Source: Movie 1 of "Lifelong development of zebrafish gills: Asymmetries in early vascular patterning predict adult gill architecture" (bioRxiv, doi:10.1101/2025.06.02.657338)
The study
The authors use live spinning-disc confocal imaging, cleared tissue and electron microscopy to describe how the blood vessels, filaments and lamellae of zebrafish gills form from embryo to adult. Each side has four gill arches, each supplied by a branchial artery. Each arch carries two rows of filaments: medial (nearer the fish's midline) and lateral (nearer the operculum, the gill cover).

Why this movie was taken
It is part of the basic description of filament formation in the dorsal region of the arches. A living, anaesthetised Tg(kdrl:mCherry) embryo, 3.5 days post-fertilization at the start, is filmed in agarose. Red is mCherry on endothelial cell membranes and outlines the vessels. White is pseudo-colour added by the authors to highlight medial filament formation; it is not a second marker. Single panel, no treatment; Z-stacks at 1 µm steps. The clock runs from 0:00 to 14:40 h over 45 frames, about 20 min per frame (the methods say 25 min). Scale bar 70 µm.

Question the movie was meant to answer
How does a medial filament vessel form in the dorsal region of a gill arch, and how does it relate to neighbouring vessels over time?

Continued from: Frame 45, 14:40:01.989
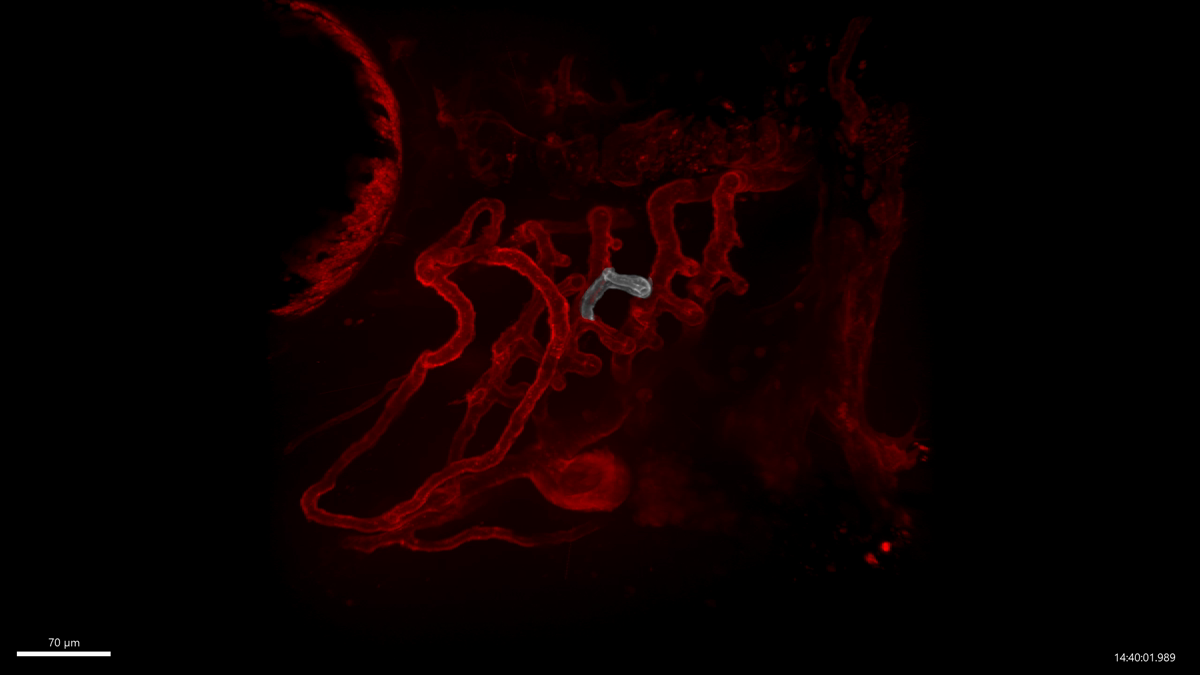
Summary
Branchial arteries carry blood from the heart up through the arches, and filament vessels will add gas-exchange loops to that route. kdrl:mCherry shows one medial filament vessel taking shape while its branchial artery stays a tube. At 0:00 it is a compact endothelial cluster of 10–12 µm overlapping the artery's wall. By 2:20 it is larger and angular. A stalk along the artery appears from about 2:40, and by 7:40 the structure is a bent vessel just over 50 µm long. The part outside the artery grows throughout, from about 7 µm to 15 µm at 7:40 and 30 µm at 14:40, fastest between about 9:40 and 13:40. The rounded head becomes an outer limb about 12 µm wide with a broader tip, and from about 12:20 an inner wall seems to divide it into two channels. Endothelial cells probably rearranged into the tube, although division cannot be excluded.

One caution: the highlighted stalk lies within the outline of the branchial artery, and its jump at 6:00 enters tissue that was already labelled. Part of it may be artery included in the highlight, so the outer limb is the safest measure of new filament vessel.

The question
The movie answers this partly. It clearly shows the progression from a compact bud (0:00–2:20) to a bent, tube-like vessel (7:40), then a longer outer limb (11:40–14:40). The highlighted foot meets the base of the ventral filament vessel from about 6:00, most plainly at 7:40 and 14:40, favouring a shared origin on, or connection through, the same stretch of artery. The medial and ventral tips stay separate. The outer limb overlaps the next arch's artery in projection from about 12:40, but no junction is visible.

The projection leaves the first connection, the source of the cells and an open lumen unresolved. Parallel walls support a tube, but blood flow is not shown.

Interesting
1. Dorsal to the bend, the same artery grows another bud: a low bump by 9:40, a curl at 11:40 and a knob about 9 µm tall at 14:40. The next artery forward does the same from about 5:20, also dorsal to an older, longer bud. Buds may therefore be added successively along each arch, toward its dorsal end. Confidence is moderate; filming both arteries for another day, with endothelial nuclei labelled, would test this.

2. The outer limb's inner wall ends just short of the tip, so the limb could already be a hairpin of outgoing and returning channels, like the paired afferent and efferent arteries of a mature filament (PMC12927525). One blind bud would then make both limbs itself, without fusing with the ventral vessel. Confidence is low to moderate, because a seam between cells could look similar; single optical sections, a junction marker and microangiography would distinguish these.

3. The superficial loop narrows from about 18 µm at 0:00–4:20 to 12–13 µm at 11:40–14:40, as its ventral front corner moves far forward and a rounded ventral structure, possibly part of the heart, becomes sharply outlined. Stretching by the growing or shifting jaw could narrow the loop, but weaker flow under long anaesthesia could also contribute and might slow filament growth. Confidence is low, because depth and position changed too. Heart rate and red-cell speed could be recorded alongside growth, compared with briefly anaesthetised siblings.

